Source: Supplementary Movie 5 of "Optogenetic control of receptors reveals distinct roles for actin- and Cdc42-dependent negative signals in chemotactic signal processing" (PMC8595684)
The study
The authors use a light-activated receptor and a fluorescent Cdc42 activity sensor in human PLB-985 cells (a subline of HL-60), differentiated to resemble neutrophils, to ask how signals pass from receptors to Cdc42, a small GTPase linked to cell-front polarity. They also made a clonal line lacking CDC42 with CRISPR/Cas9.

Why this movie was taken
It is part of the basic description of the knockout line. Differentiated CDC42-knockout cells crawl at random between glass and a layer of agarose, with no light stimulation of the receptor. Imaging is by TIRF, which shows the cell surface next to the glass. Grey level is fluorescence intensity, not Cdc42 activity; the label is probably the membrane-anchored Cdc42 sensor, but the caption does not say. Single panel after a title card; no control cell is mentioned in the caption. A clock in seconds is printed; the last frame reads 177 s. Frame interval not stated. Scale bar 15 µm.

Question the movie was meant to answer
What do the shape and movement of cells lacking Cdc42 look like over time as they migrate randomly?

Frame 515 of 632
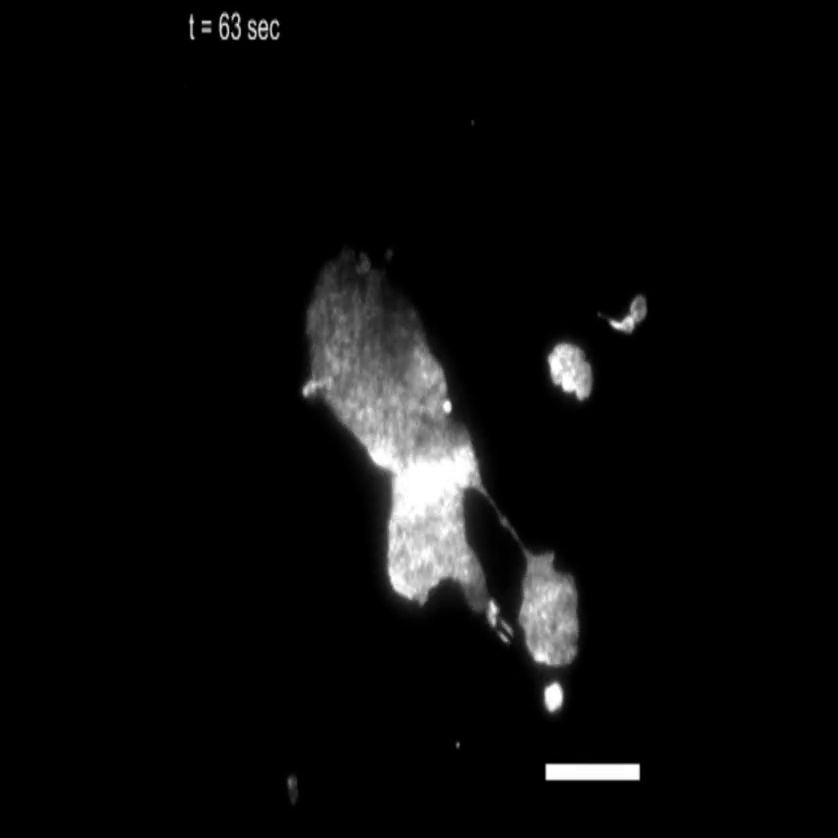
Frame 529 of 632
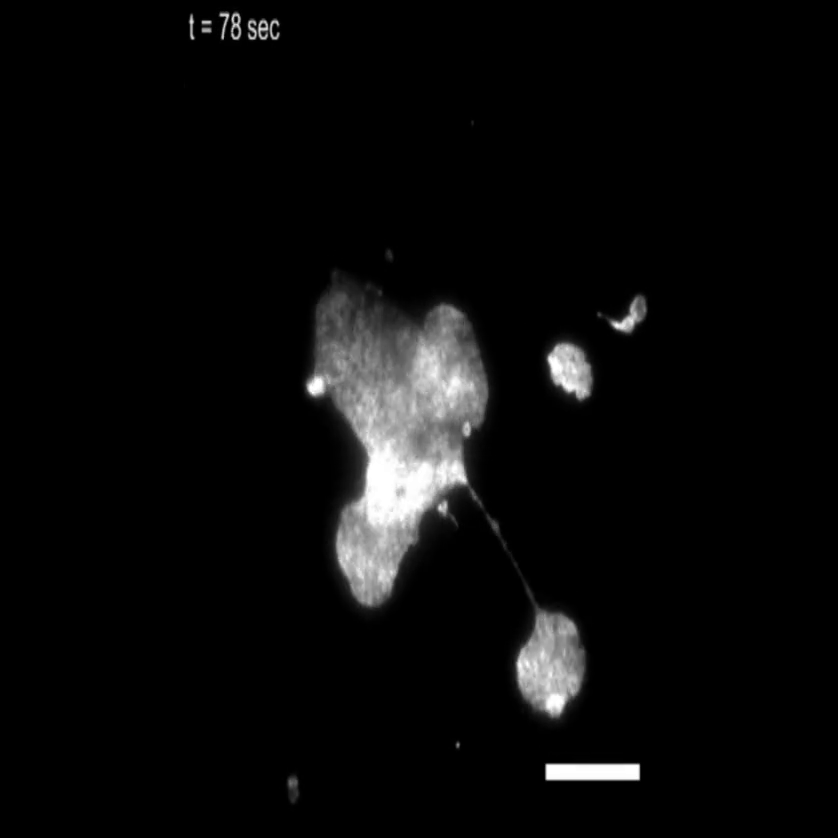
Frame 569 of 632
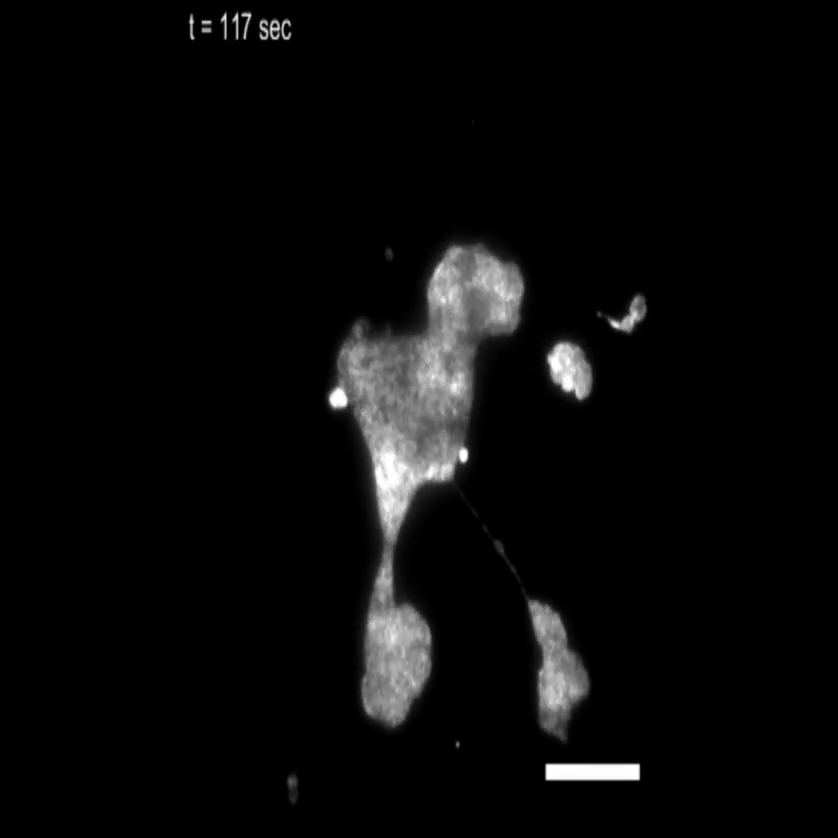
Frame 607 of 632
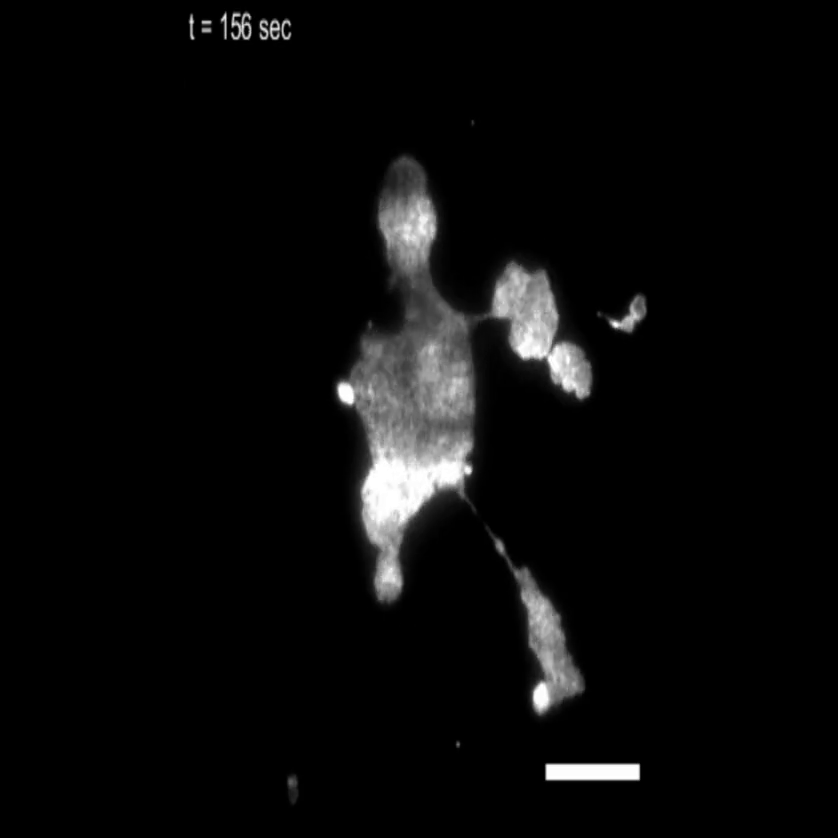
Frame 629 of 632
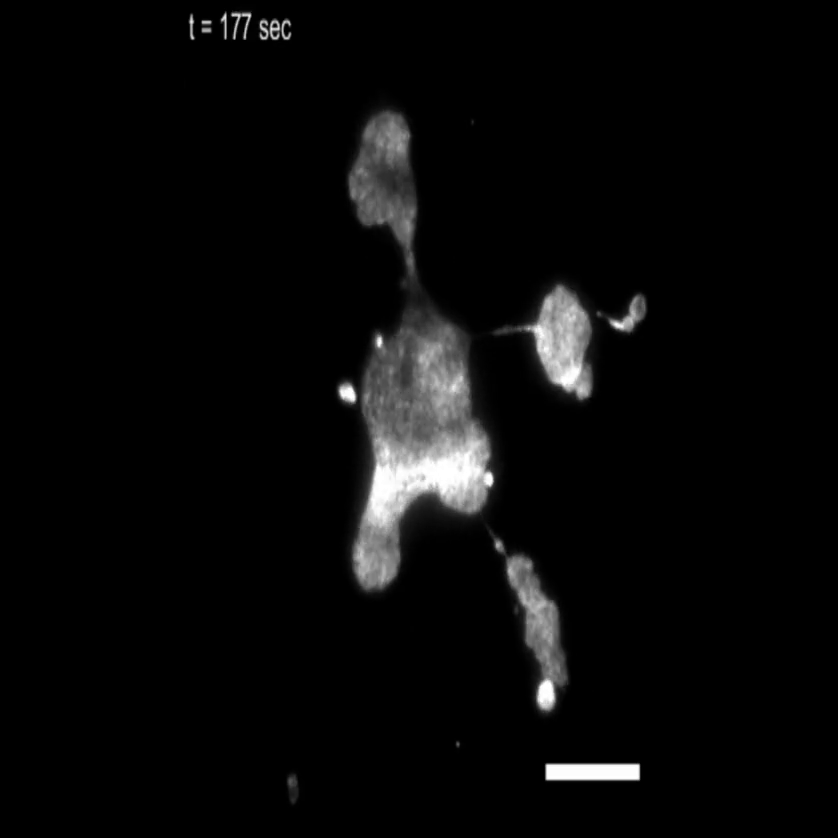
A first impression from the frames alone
A surface particle travels rearward along the flank while new fronts leave at the opposite end. Seen: a bright dot beside the oval is nearly static until about 51 s, then moves step by step along the flank toward the central mass and tether root until 177 s, roughly 10 µm by the scale bar. Meanwhile the oval's new fronts extend the other way and the tether root stays nearly still until late. Established: crawling leukocytes can carry surface-bound particles rearward by cortical or membrane flow. Inference: this dot may be a natural tracer showing that a coherent rearward flow starts when the oval repolarises, with the bright central mass acting as its rear. The notes do not mention it. A particle simply pushed by the bulging flank is the main alternative.

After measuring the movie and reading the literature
Speck on cell flank moves with nearby bulges
One bright speck on the side of one cell lacking Cdc42 moves about 10 µm, past the base of a thin tether, but it moves mainly when the cell edge right beside it bulges, and hardly at all while distant new fronts grow fastest, so it does not show a steady rearward surface flow.

This rests on one speck on one of two knockout cells in the movie. Its identity and attachment cannot be tested here, and there is no actin, myosin or membrane tracer. One test also went against the simplest passive account: an edge point started at the speck at 60 s and moved along the local normal ends on the bulge tip, 3.6-4.8 µm from the speck at 78 s. Starting about 1-2 µm lower leaves 1.2-3.4 µm.

The speck is real. It shifts 1.8 µm in the first minute and 10.4 µm net between 51 and 177 s, after correcting a 1.78-fold vertical stretch found by comparing debris with Fig. 4g.

How it moves differs from the first description. The main burst, 60-75 s, comes as a bulge grows on the same flank just above it, not at the opposite end. A test of timing supports this: over 58 intervals, step size follows outline change near the speck (Spearman 0.62, circular-shift p = 0.019) but not change at the distant upper fronts (-0.02, p = 0.70). Nine of ten large steps fall in the top quarter of local change; the tenth, at 156-159 s, does not, and one large step precedes repolarisation. From 108 to 150 s the distant fronts grow nearly four times faster than in the burst, while the speck moves only 0.09 µm per interval. After 150 s a bulge at the supposed rear carries it outward. The tether root also moves, 4.8 µm between 60 and 90 s.

The other flank speck on this cell does not head for the root, and a dot on cell 1 moves with its retracting body. Movie 4 offers no comparable speck. Internal speckle cannot report flow, because much of it stays fixed in the image, which also weakens the bright mass as a cell rear.

Seen, then: local timing. Inferred: displacement by neighbouring shape change, about 65%. A brief local slip of membrane or cortex at 60-78 s remains open; a coherent flank-wide flow is unlikely.

The passages read in the source paper report tethers but no particle, and neither Fig. 4 nor Supplementary Fig. 3 shows this cell. The nearest opened work shows surface objects reaching the rear without active transport; beads can also ignore cortical flow, and HL-60 cells have long-range cortical flows. What is left as new is a single instance, of low interest.

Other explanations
1. Coherent flank-wide rearward flow set off by repolarisation, with the bright mass as rear (about 8%). For: speck-root gap shrinks from 10.3 to 1.7 µm. Against: distant fronts grow faster in the quiet phase (14.1 µm2 per interval at 108-150 s, steps 0.09 µm) than in the burst (3.7 µm2, steps 1.02 µm); the other flank speck moves 1.7 µm up and 4.5 µm inward; the supposed rear itself bulges and carries the speck outward from 150 s.

2. Short local slip of membrane or cortex round the new bulge at 60-78 s (about 25%). For: tangential residue, checks. Against: nothing decisive; no usable tracer.

3. Drift or tracking artefact (under 2%): debris is fixed and the speck is plain in every frame.

Speckle test is uninformative. Window matching finds no directed interior flow and recovers a synthetic 5,2 px shift, but speckle stays correlated at zero shift over 60 s (0.51 flank, 0.44 bulge, 0.64 bright zone; 0.18 in mid oval). A dark row stays at 238-243 and a bright row mostly at 250-280, with exceptions at some times and columns. Much of the pattern is fixed in the image, from illumination or contact structure (which one is untested), so the bright mass may partly be this band.

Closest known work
Nearest opened: PMC5636814 (passages). Dictyostelium membrane stays fixed to the substratum and so moves rearward relative to the cell; it cites beads that stay still and collect at the rear as the cell advances. Same: surface objects end at the rear without being actively carried. Differs: this speck moves in the laboratory frame, in step with bulges beside it.

PMC12849310 (opened, passages): detached Dictyostelium have cortical flow, but attached beads show no net movement; a bead need not report flow.

PMC13279283 (opened, passages): HL-60 cells with Rho-driven long-range cortical flow and blebs opposite the active-Rho site; nearest neutrophil-like result to the proposed idea; no particle tracing in the passages read.

PMC3770602 and PMC6805013: search abstracts only, not opened.

Left as new: only one instance of a speck displaced beside bulges in a Cdc42-null cell.

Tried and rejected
First tracker jumped to a static bright patch at 69 s; discarded. Speckle matching rejected as flow evidence. Normal-advection test not decisive because of starting-point sensitivity, and it goes against simple carriage at 60-78 s. A check used only as a montage; its last control frames include the next title card. Left-flank blob track has gaps. Root positions and the cell 1 dot were read by eye.

